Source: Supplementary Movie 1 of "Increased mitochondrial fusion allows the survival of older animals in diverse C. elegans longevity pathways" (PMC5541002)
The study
The authors examine how insulin signalling and a ubiquitin ligase act on mitochondrial shape in C. elegans body-wall muscle, and how this relates to lifespan. As one physiological test they use swimming in liquid as physical exercise, comparing wild-type animals with mutants.

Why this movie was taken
It is the solid-surface reference for the swimming assay; companion movies show wild-type and daf-16 mutant animals in M9 buffer. Here wild-type adult hermaphrodites are filmed on a solid agar surface, with no liquid added and no treatment described. It is a single greyscale panel of whole animals, apparently in transmitted light, with no fluorescent marker to read. The file has 40 frames. Frame interval, total duration and scale are not stated, and no clock, scale bar or label is visible in the first and last frames.

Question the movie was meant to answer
How do wild-type adult worms move on solid agar, in body posture, bending and displacement, as a baseline for comparison with worms in liquid?

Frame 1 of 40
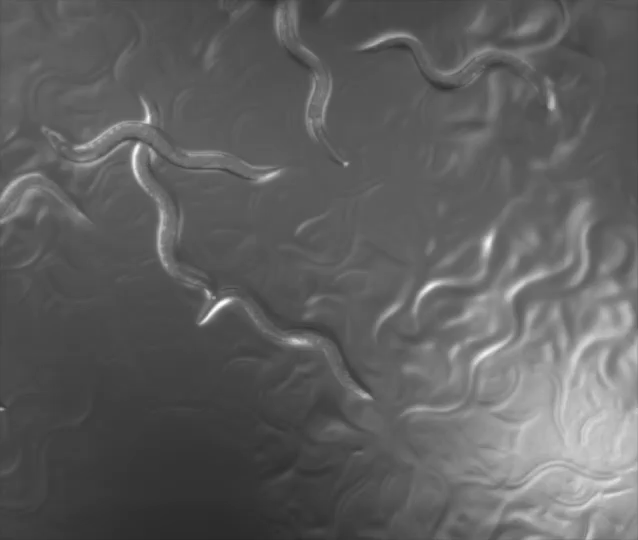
Each adult is probably crawling, or poised to crawl, holding a wave of alternating bends generated by its body-wall muscle. In C. elegans this muscle runs in four longitudinal strips beneath the cuticle. Cholinergic motor neurons contract one side while GABAergic neurons relax the opposite side, and stretch feedback passes each bend along the body. The animal lies on its left or right side, so these dorsal and ventral bends fall in the plane of the agar. A thin water film presses it down into a shallow groove that resists sideways slip, turning travelling bends into thrust. In liquid that resistance drops, and worms are known to switch to faster, longer-wavelength, C-shaped bending (PMC4277086). That contrast, and the load it puts on mitochondria-rich muscle, is what the swimming assay exploits; this movie supplies the solid-surface baseline.

Here the fully visible worms hold shallow S shapes with roughly one to two wavelengths along the body, and none is tightly coiled, which fits crawling posture and muscle tone. Two animals cross, one passing under the other's mid-body near its own end, and the lower of the two nearly touches a third worm end to end. Curved, worm-width grooves across the surface probably record earlier crawling. A single frame cannot show speed, direction or whether any animal is paused.

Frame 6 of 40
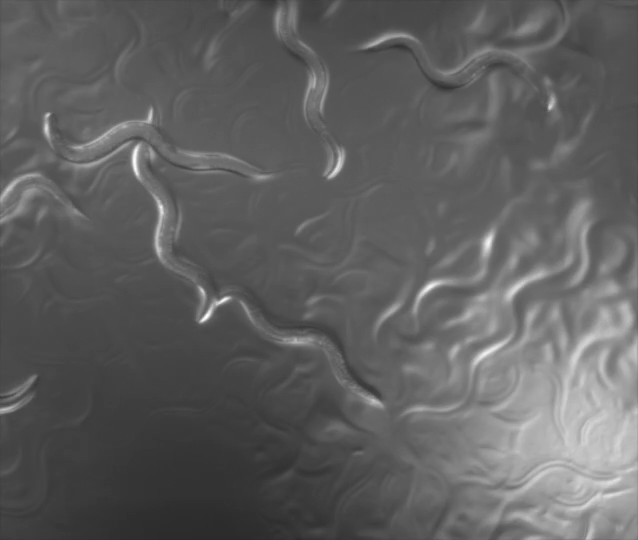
Several worms are crawling by passing bends along the body while each bend stays almost fixed on the agar, so the body slides along its own curve with little sideways slip. In the crossing pair, the animal beneath draws in its upper tip as its lower end advances, yet its mid-body curves barely move. The animal across it swings its leading end into a new bend and withdraws its tapered opposite end. The central worm likewise advances and curls its leading end. These ends are probably heads, whose neck muscles set the next bend for the body to follow, which would make this forward crawling.

The end-to-end contact is a hand-over: the leading end of the lower crossing animal moves into the spot that the third worm's tip is leaving. Which end of that third worm this is cannot be told, so it may be crawling forward or backing off. Another worm enters from the edge and gains about a sixth of a body length; the others advance about a tenth or less. Two hardly move, probably pausing, so activity differs between animals on the same surface.

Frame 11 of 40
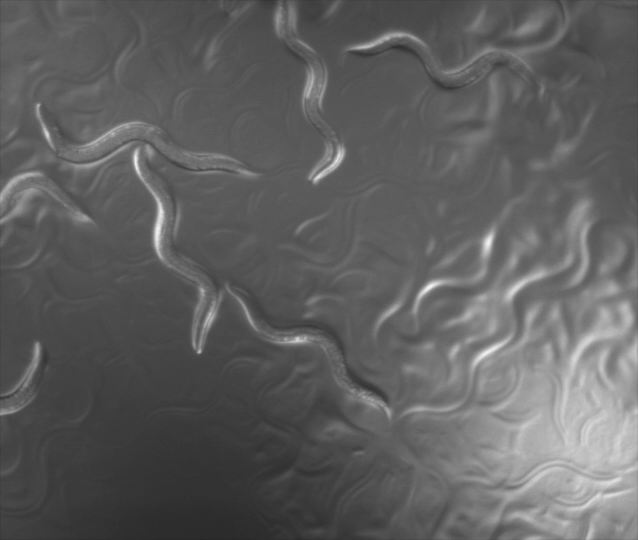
The lower animal of the crossing pair and the central and entering worms keep crawling forward, but motion is no longer plainly forward in every animal. The lower crossing animal shows the forward wave best: its blunt, probable head pushes on about a tenth of a body length while its tail slips out of sight beneath its neighbour, yet its mid-body bends hold their place on the agar. That is the low-slip grip expected of a solid surface. The entering worm curls farther in and the central worm extends its head bend, probably as neck muscles set the next curve.

The end-to-end worms have separated. Touch to the front of the body, sensed by ALM and AVM, or to the nose, sensed by ASH and FLP, can trigger backing (PMC3145979). The lower crossing animal shows none and moves on; the other worm keeps drawing away, which would be backing if its contact end is its head.

The two worms I called probably paused now move. The one near the upper edge pushes out its finely tapered, tail-like end and pulls in its opposite end, by about a twentieth of a body length, so it is probably making a short reversal.

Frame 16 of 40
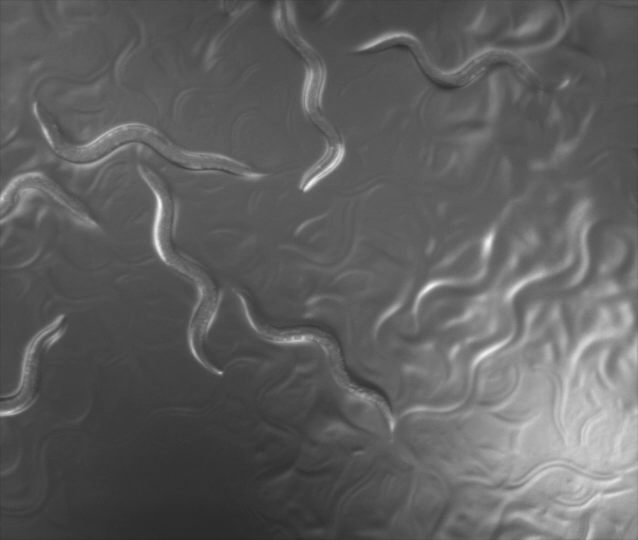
Forward crawling carries on, and two animals now show how the next half-wave begins: the head switches its bend to the other side while the bends behind it keep their places on the agar. The lower animal of the crossing pair steadily sweeps its head across its previous line of travel into a new curve, and its tail slides clear of its neighbour. The entering worm straightens as more of its body arrives, then hooks its blunt head the opposite way. Neck muscles on the formerly relaxed side are probably now contracting; in other work, head motor neurons such as SMD and RMD drive such alternation, and stretch-sensing motor neurons pass each bend backward.

The worm near the upper edge changes direction. It draws its tapered tail back in and sends its other, probable head end out at a new angle instead of into the groove it had left. This fits a brief reversal followed by forward movement on a new heading; in other work worms cycle spontaneously between forward runs, reversals and turns (PMC8570696).

The upper animal of the crossing pair may be starting the opposite switch: its probable head flicks sideways and returns, while its tapered end edges outward. That could be slight backing or only straightening.

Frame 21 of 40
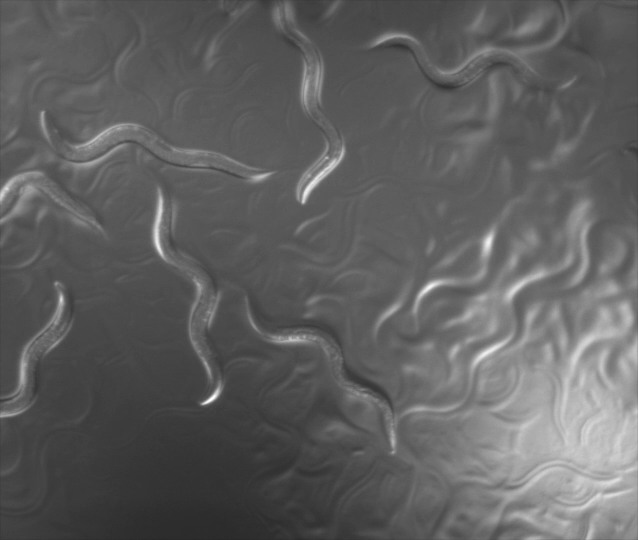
The crawling animals alternate their head bends: the lower animal of the crossing pair swings its head from one side through straight to the other, then drives forward about a tenth of a body length in that new curve. Its tail draws in along the same path and its mid-body bends stay nearly fixed on the agar. The worm that entered from the edge similarly advances and curls its head to the opposite side. Head muscles on the two sides are probably trading contraction and relaxation, with each new bend laid down where the body will follow.

The upper animal of the crossing pair moves differently. Its probable head draws in while its tapered end keeps edging outward, with its bends held in place, which makes slow backing more likely than the straightening I allowed earlier. If so, its motor circuit has probably shifted from AVB and B-type neurons, which drive forward crawling in other work, to AVA and A-type neurons. The head assignment remains uncertain, and no trigger is visible.

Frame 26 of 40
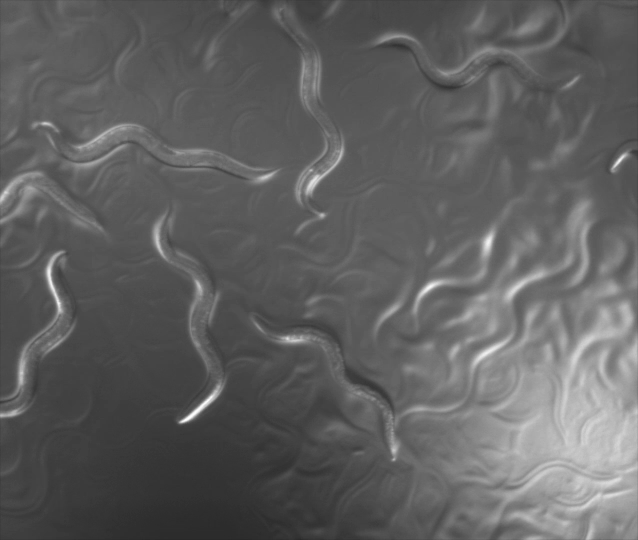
Forward crawling continues by repeated handing of curves from head to body. The lower animal of the crossing pair opens its hooked head and pushes about a tenth of a body length ahead, so the curve once held at the head now sits just behind it, at almost the same place on the agar. Its tail draws in by a similar amount, as expected if each contracted muscle segment relaxes as the next one back takes over the bend.

The worm from the left edge extends its head, then hooks the tip to the opposite side. The central worm's head makes a similar hook, showing that head muscle begins the next half-wave before the mid-body bends shift. A further worm pokes in from the far edge.

The upper animal of the crossing pair still edges out at its tapered end, while its probable head draws in and flicks sideways. This supports slow backing, with head muscles remaining active; the flick alone could be foraging.

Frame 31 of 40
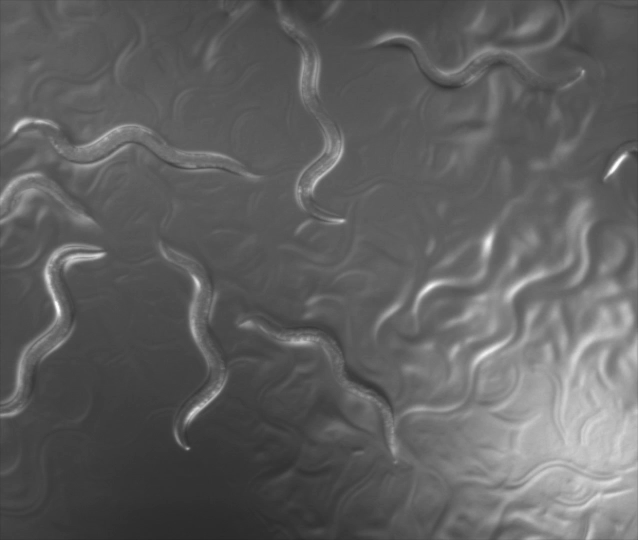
Two animals switch direction while the steady crawlers turn their latest head hooks into body bends. The upper animal of the former crossing pair pushes its blunt, probable head out into a new curve and draws in its finely pointed tail, so its bout of backing has ended and forward crawling has resumed; its circuit has probably returned from AVA and A-type to AVB and B-type drive. The worm that had separated from the end-to-end contact also stops drawing away. Its near end swings to a new angle and its body begins to slide back toward its old neighbour. This makes that end its probable head, and its earlier withdrawal probable backing.

The worm from the left edge pushes its head steadily through a near right-angle curve while the bends behind keep their places. The central worm likewise lengthens its hook with little mid-body shift. The lower animal of the former pair advances and bends its head tip the other way, while its tail withdraws about a tenth of a body length along its track.

The worm near the upper edge moves mainly its leading tip, while its body stays put, so head muscles can act during a pause in travel.

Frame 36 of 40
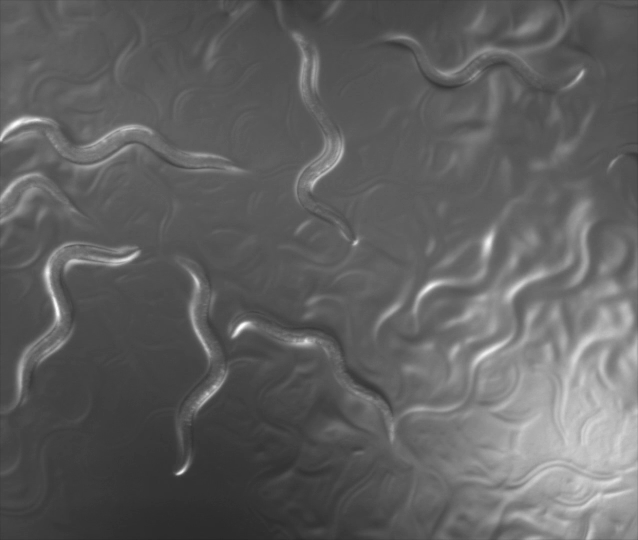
The travelling worms complete another stretch of forward crawling, each body following the path laid down by its head. The left-edge worm gains about a tenth of a body length while its bends hold their places; its head tip dips, then lifts to the opposite side. Its neighbour, the lower worm of the former crossing pair, does the same more fully, opening its hooked head, straightening and bending the other way, probably as contraction passes between opposing neck muscles. Both draw in their tails along existing curves.

The upper worm of that pair carries its head to the edge of the field as its pointed tail follows. The formerly end-to-end worm now moves back toward its neighbour, its probable head hooking into a fresh curve while its far end withdraws.

The central worm uncurls its head hook as its tail leaves the upper edge, exposing a body-shaped groove. This supports the earlier reading of such grooves as crawling tracks and shows how little the body slips sideways.

The worm at the far edge slides the end it had recently extended back along its own curve. This is more like a brief reversal than a head swing, though its identity as head or tail is not visible. The upper-edge worm creeps by only a few hundredths of a body length, so pace still varies.

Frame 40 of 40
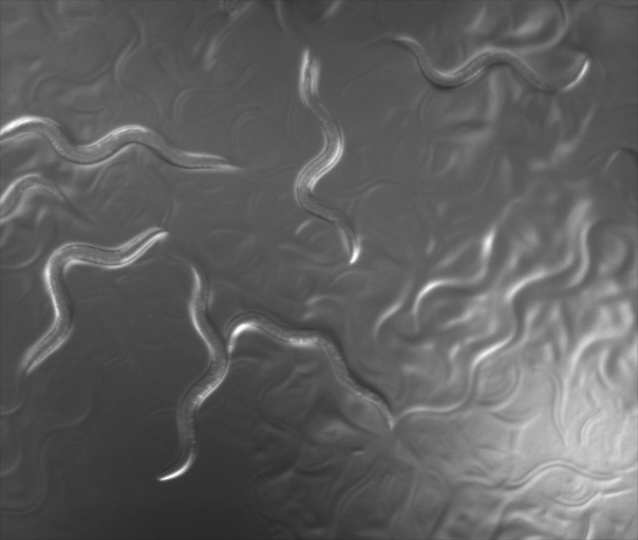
The body-wall muscle keeps passing bends backward, so most travelling worms crawl forward to the end of the movie. The left-edge worm sweeps its head steadily to the opposite side and gains roughly a tenth of a body length, while its mid-body bends stay in place and its tail leaves an empty groove. The lower worm of the former crossing pair straightens its head, then hooks it; the central worm also rebends its head as its tail follows.

The pointed-tailed upper worm of that pair draws its tail in further as its front passes out of the field. A different animal, the formerly end-to-end worm, extends its hooked, probable head until it reaches the mid-body of the lower worm. Contact comes only in the last frames, so whether this touch sets off backing cannot be seen. The upper-edge worm creeps, and the far-edge worm's extended end is gone from view, leaving a faint track, so a brief reversal remains its likeliest explanation.

The baseline is thus shallow S-shaped, low-slip crawling at uneven pace, broken by slow changes of direction, without swimming-like C bends. Bend frequency cannot be given without a time scale, and mitochondria are not visible here.

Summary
Body-wall muscle bends the worms alternately dorsally and ventrally, and the agar film and groove hold each bend in place, so travelling waves become thrust. Three worms crawl forward throughout: over frames 1–40 the left-edge entrant advances slightly more than a body length, the lower animal of the crossing pair about three-quarters, and the central worm about half. Their heads swing to alternate sides, and their bodies follow each new curve: the entrant's head hook at frame 31 is a body bend by frame 40, at the same place.

Other worms change direction. The upper crossing worm crawls forward until about frame 10, backs slowly by less than a tenth of a body length until about frame 25, then crawls forward again, its front passing out of the field by frame 40. The end-to-end worm draws away by roughly a quarter to a third of a body length until about frame 27, then returns with its near end leading and touches its neighbour at frames 39–40. The upper-edge worm makes a short probable reversal at frames 6–11, moves the other way until about frame 24, pauses to frame 30, then creeps on. The far-edge worm extends until about frame 30 and withdraws afterwards.

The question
The movie answers the question partly. Posture is clear: wild-type adults hold shallow S shapes, roughly one to two wavelengths long, without tight coils or swimming-like C bends. In the companion movie, wild-type worms in M9 instead form single C bends and near-closed loops. Bending is clear in the steady crawlers, where head bends become body bends that stay nearly fixed on the agar (frames 11, 21, 31 and 40), so sideways slip is low. Displacement is clear only in relative terms: up to slightly more than a body length in 40 frames, and little net travel for worms that reverse or pause. Speed and bend frequency need a time scale, and few animals are fully visible.

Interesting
First, the end-to-end worm moves away from its neighbour until about frame 27, then returns. Its near end swings to a new angle before leading the return, so it is probably the head and the withdrawal probably backing. Nose touch, sensed by ASH and FLP, can trigger backing (PMC3145979), but this worm is already withdrawing as the movie starts, so the trigger is not seen. Higher magnification and controlled nose touch, with ASH or AVA calcium imaging, would test this.

Second, three worms travel half a body length or more while others reverse, pause or creep. Spontaneous cycling between forward runs and reversals is known (PMC8570696); roaming and dwelling states, food, contact or individual health may also contribute. The difference is clear, but its cause is a guess. Long tracking of age-matched single worms on and off food would test it, and matters for an exercise baseline.

Third, the upper-edge worm bends its leading tip at frames 24–30 while its body does not slide along its track. Head muscle may be active without launching a full body wave. I am fairly confident of the pause, and moderately confident that this tip is the head, because the opposite end tapers finely and the tip takes a new angle after the probable reversal. Curvature tracking with SMD or RMD silencing would test it.

